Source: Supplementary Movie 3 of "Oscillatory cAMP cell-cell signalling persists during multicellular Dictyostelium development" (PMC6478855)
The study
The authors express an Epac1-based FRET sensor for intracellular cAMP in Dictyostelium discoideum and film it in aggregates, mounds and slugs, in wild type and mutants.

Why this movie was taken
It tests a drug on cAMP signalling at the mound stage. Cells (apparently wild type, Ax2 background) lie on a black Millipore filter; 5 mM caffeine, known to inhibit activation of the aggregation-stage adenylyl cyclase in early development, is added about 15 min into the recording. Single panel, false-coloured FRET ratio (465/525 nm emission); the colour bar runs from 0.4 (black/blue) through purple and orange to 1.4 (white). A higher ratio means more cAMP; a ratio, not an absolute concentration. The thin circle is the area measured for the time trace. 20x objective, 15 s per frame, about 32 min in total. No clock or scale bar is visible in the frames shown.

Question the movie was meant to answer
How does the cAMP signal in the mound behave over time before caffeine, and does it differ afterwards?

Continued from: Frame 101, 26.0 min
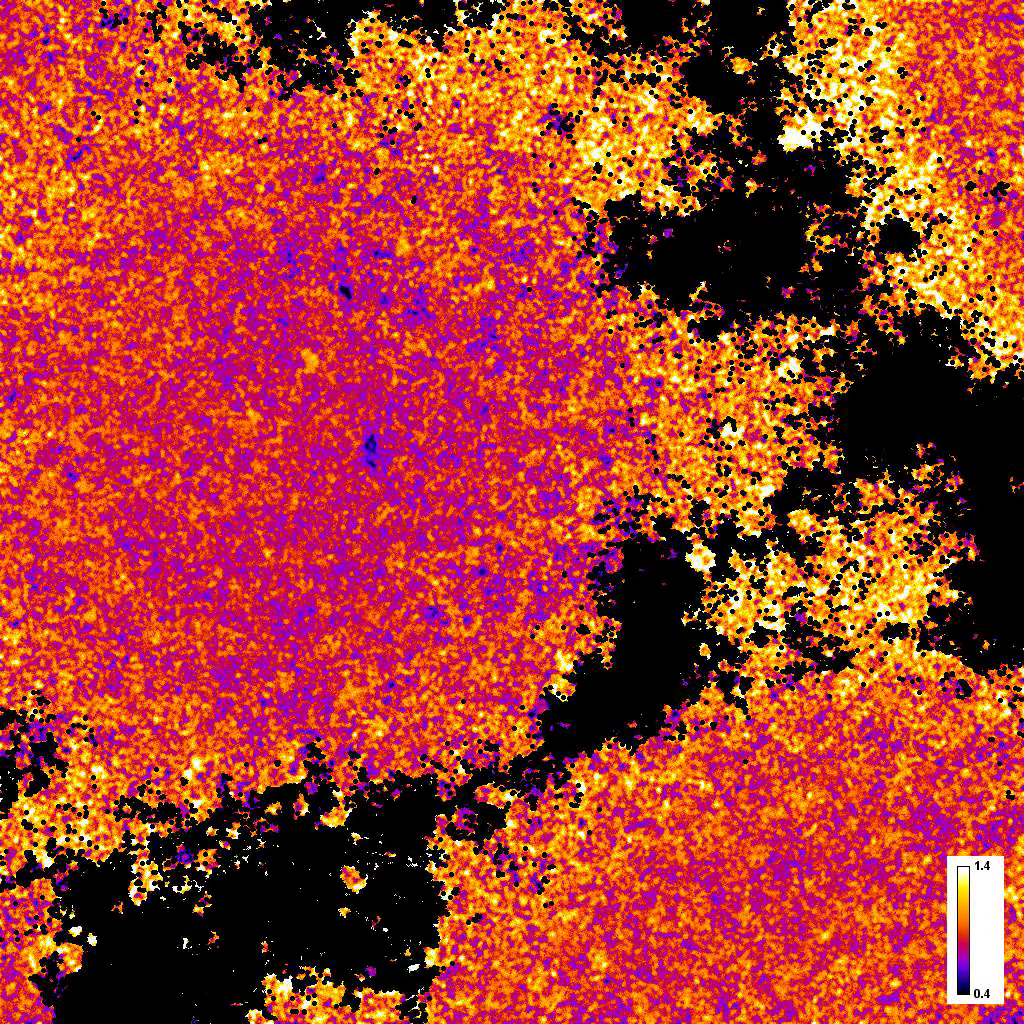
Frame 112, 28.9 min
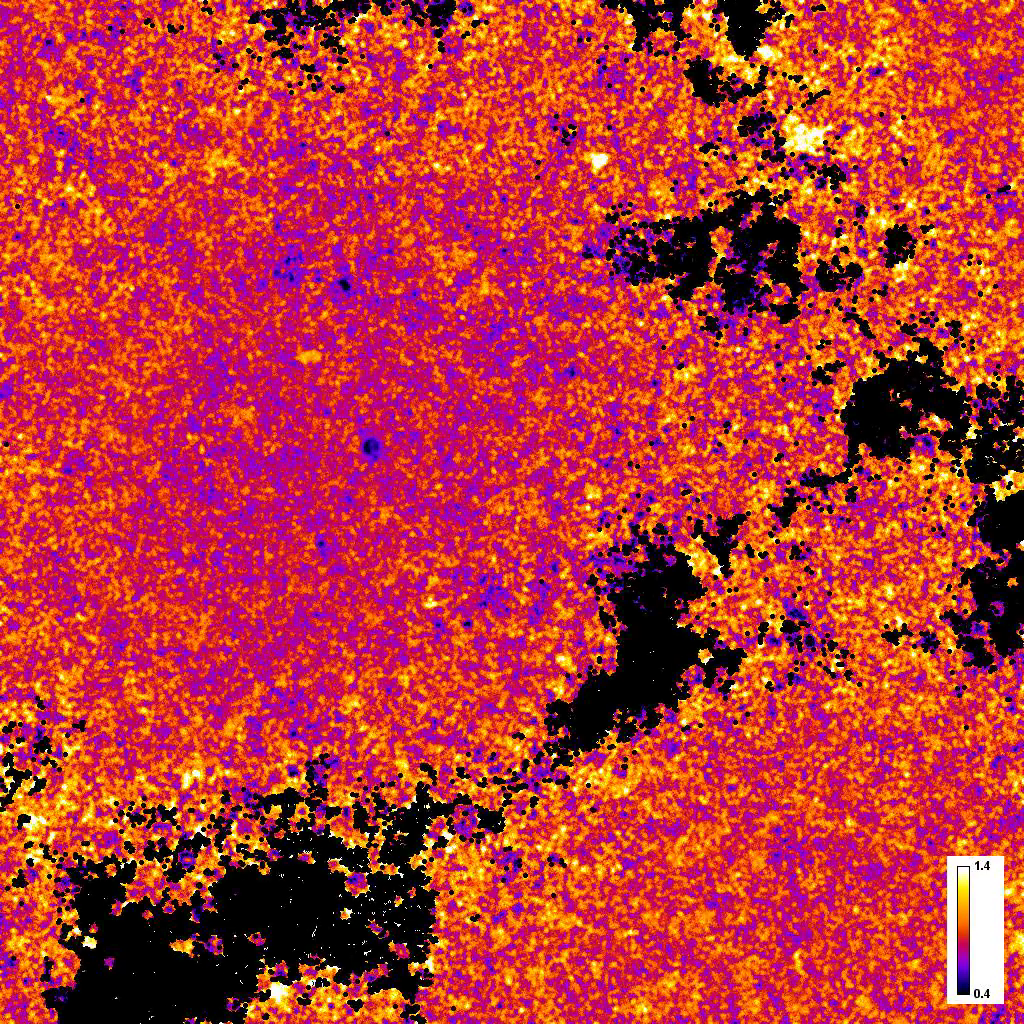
The large mound's cells now appear to pass one very weak cAMP wave, so the relay is strongly damped but perhaps not silent. Central cells rise by only about 0.02, peak near 26.5 min and then fall; rings farther out peak later, near 28 min and beyond, in the order of the baseline waves but about half as fast and several times weaker. The rise shows only when many cells are averaged. Its outward order in every direction argues against a focus change alone. The neighbouring mound peaks near 27 min, interior slightly before the flank, about 3.5 min after its previous small rise, and then falls, though part of that change follows the graininess of the signal. Incomplete block, or recovery, of receptor-driven ACA activation is a likely cause. Behind the weak wave the large mound's centre keeps falling to about 0.79, just below its earlier level under the drug.

The thinner tissue changes more. Its high ratio subsides on the large mound's right flank and upper margin by about 27.6 min, then across much of the far mass and the former bridge by 28.9 min, leaving little contrast with the interior. The decline moves from thicker tissue toward the gaps on both sides, with no rise ahead of it. Stronger sensor signal removing thin-edge bias explains this best, although a real fall in cAMP could contribute. Filling has slowed, and some remaining gaps may be truly sparse in cells.

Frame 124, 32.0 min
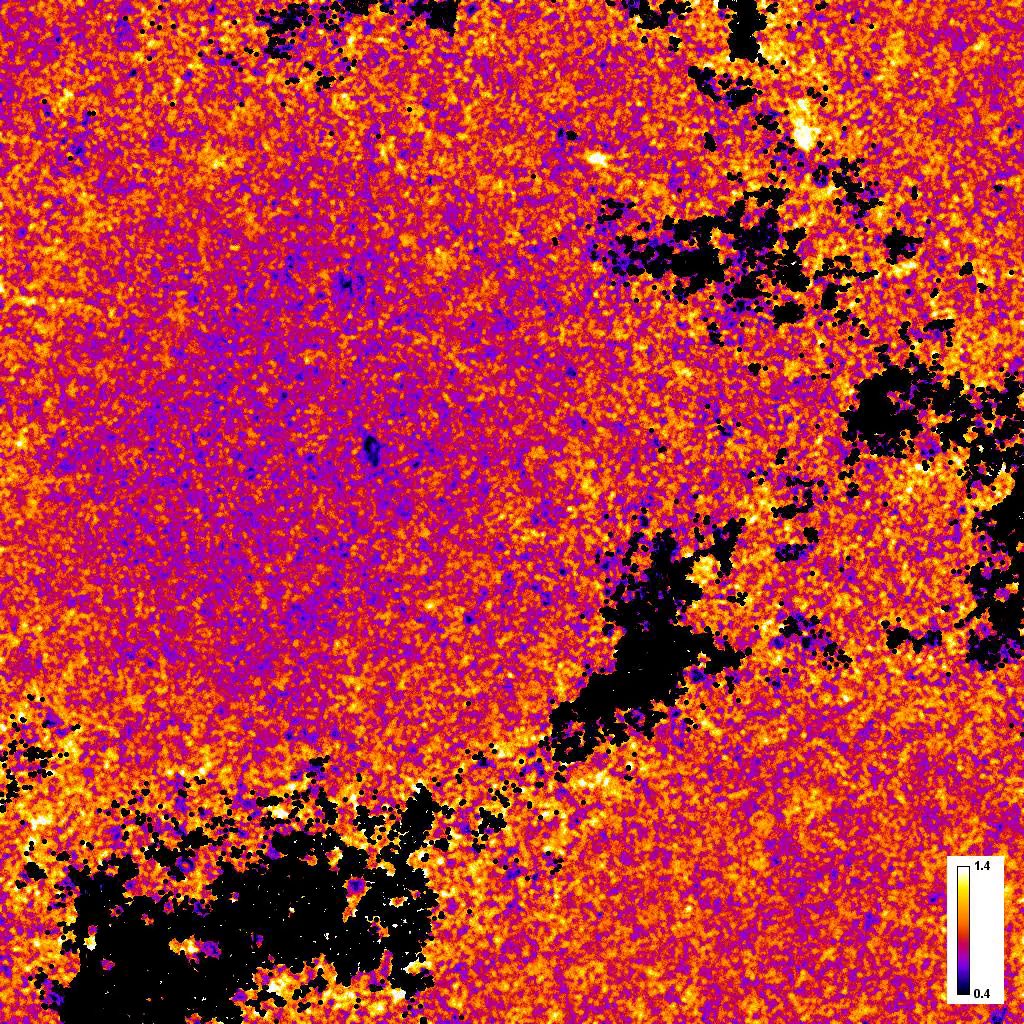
The large mound's cells end the movie without any relay wave of baseline size, about 16 minutes after the presumed caffeine addition. The faint ring reaches the outer interior near 29.5 min and fades, and no second one follows it. Cytosolic cAMP in the central and lower-left interior keeps drifting down, a fall under way since about 27 min, and ends near 0.77, below the level between the later baseline pulses. This began like recovery behind a weak wave but went further, so RegA may be outpacing residual synthesis, though a small brightness or focus change could contribute. A falling level also argues against slowed cAMP breakdown, which I had kept open. The neighbouring mound rises and falls once more by about 0.04, peaking near 30.2 min in the interior, again about 3.4 min after its last rise. The remaining gaps barely change.

Overall, the mound fired four spreading pulses at shortening intervals of about 4.4 to 3 min before the drug; afterwards it kept a middling ratio, with only one faint wave late on. This fits a mound relay that still depends on receptor-driven ACA, strongly but perhaps not completely blocked. The movie alone cannot exclude other caffeine targets or effects of adding liquid, nor show whether single cells still pulse out of step.

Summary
Starved amoebae in mounds relay cAMP: extracellular cAMP acting on cAR1 probably activates ACA, secreted cAMP excites neighbouring cells, and adaptation plus RegA reset each cell. The large mound began quiet, then fired four pulses before the drug. Its central cells peaked at about 3.4, 7.8, 11.2 and 14 min, the last more weakly, and each rise spread outward while the centre recovered, so the interval shortened from about 4.4 to 3 min. The neighbouring mound pulsed with its own timing, and by 14–15 min the arm beyond the bridge carried a wave toward the large mound, so several relay sources probably coexisted.

The sensor signal vanished everywhere at 15.6 min, most likely a blank frame during caffeine addition; the fourth wave was then crossing the large mound's outer interior. From about 16.5 to 25 min no wave crossed the large mound, whose centre stayed almost flat at a middling ratio. One faint outward wave, about 0.02 against 0.06–0.12 for the first three pulses, then probably left the centre near 26.5 min. The central ratio fell from about 27 min to the end. The neighbouring mound showed small rises near 23.3, 27 and 30.2 min, partly confounded by focus. Thin tissue was lost and then reappeared, probably mainly through focus changes, making its high ratio unreliable.

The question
Before caffeine, cAMP in the mound oscillates every 3 to 4.5 min as pulses that spread outward, four in 15 min. Afterwards pulses of that size are absent to the end (15.9–32.0 min), while the ratio stays middling instead of collapsing and only late drifts lower. The movie answers clearly that the signal differs: strong coordinated waves stop. It does not show complete silence, because very weak, slower rhythmic changes probably return after about 23 min. It answers only partly why. This fits strong but perhaps incomplete inhibition of receptor-driven ACA activation; in other work caffeine suppressed the cAMP response of dissociated slug cells to added cAMP (PMC6345914). But the addition is inferred from the blank frame, there is no vehicle control, focus changed, and caffeine may have other targets, such as TORC2 or calcium stores (PMC3488011). Pixel noise also hides whether single cells still pulse out of step.

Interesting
1. Cytosolic cAMP apparently persists without strong waves, and a weak wave may return. Incompletely blocked ACA, or ACR balanced by RegA, could supply it; the gene for ACR, acrA, is already induced in prestalk cells from 6 h of development (PMC2952602). I am moderately sure the ratio persists, less sure of the weak wave, and unsure of the source because the sensor is uncalibrated. Test a caffeine dose series against vehicle in acrA mutants and with temperature-sensitive ACA, calibrating the sensor's minimum and holding focus.

2. Connected masses keep separate timing, and waves seem to enter the bridge region from both sides. Competing pacemakers could delay merging or divide territories. I am fairly sure of the timing difference, less so of the direction in thin tissue. Cut the bridge, or locally stimulate one mound using a light-activated cyclase, and track both phases.

3. The large mound's central interval shortens from about 4.4 to 3 min while the fourth pulse weakens. Maturing cells may recover faster, or the wave may curl into a self-re-exciting spiral, as the incomplete ring at 15 min hints. I am fairly sure of the timing but not of the cause, with only three intervals. Record undisturbed mounds for longer and map the phase of the wave around the centre.

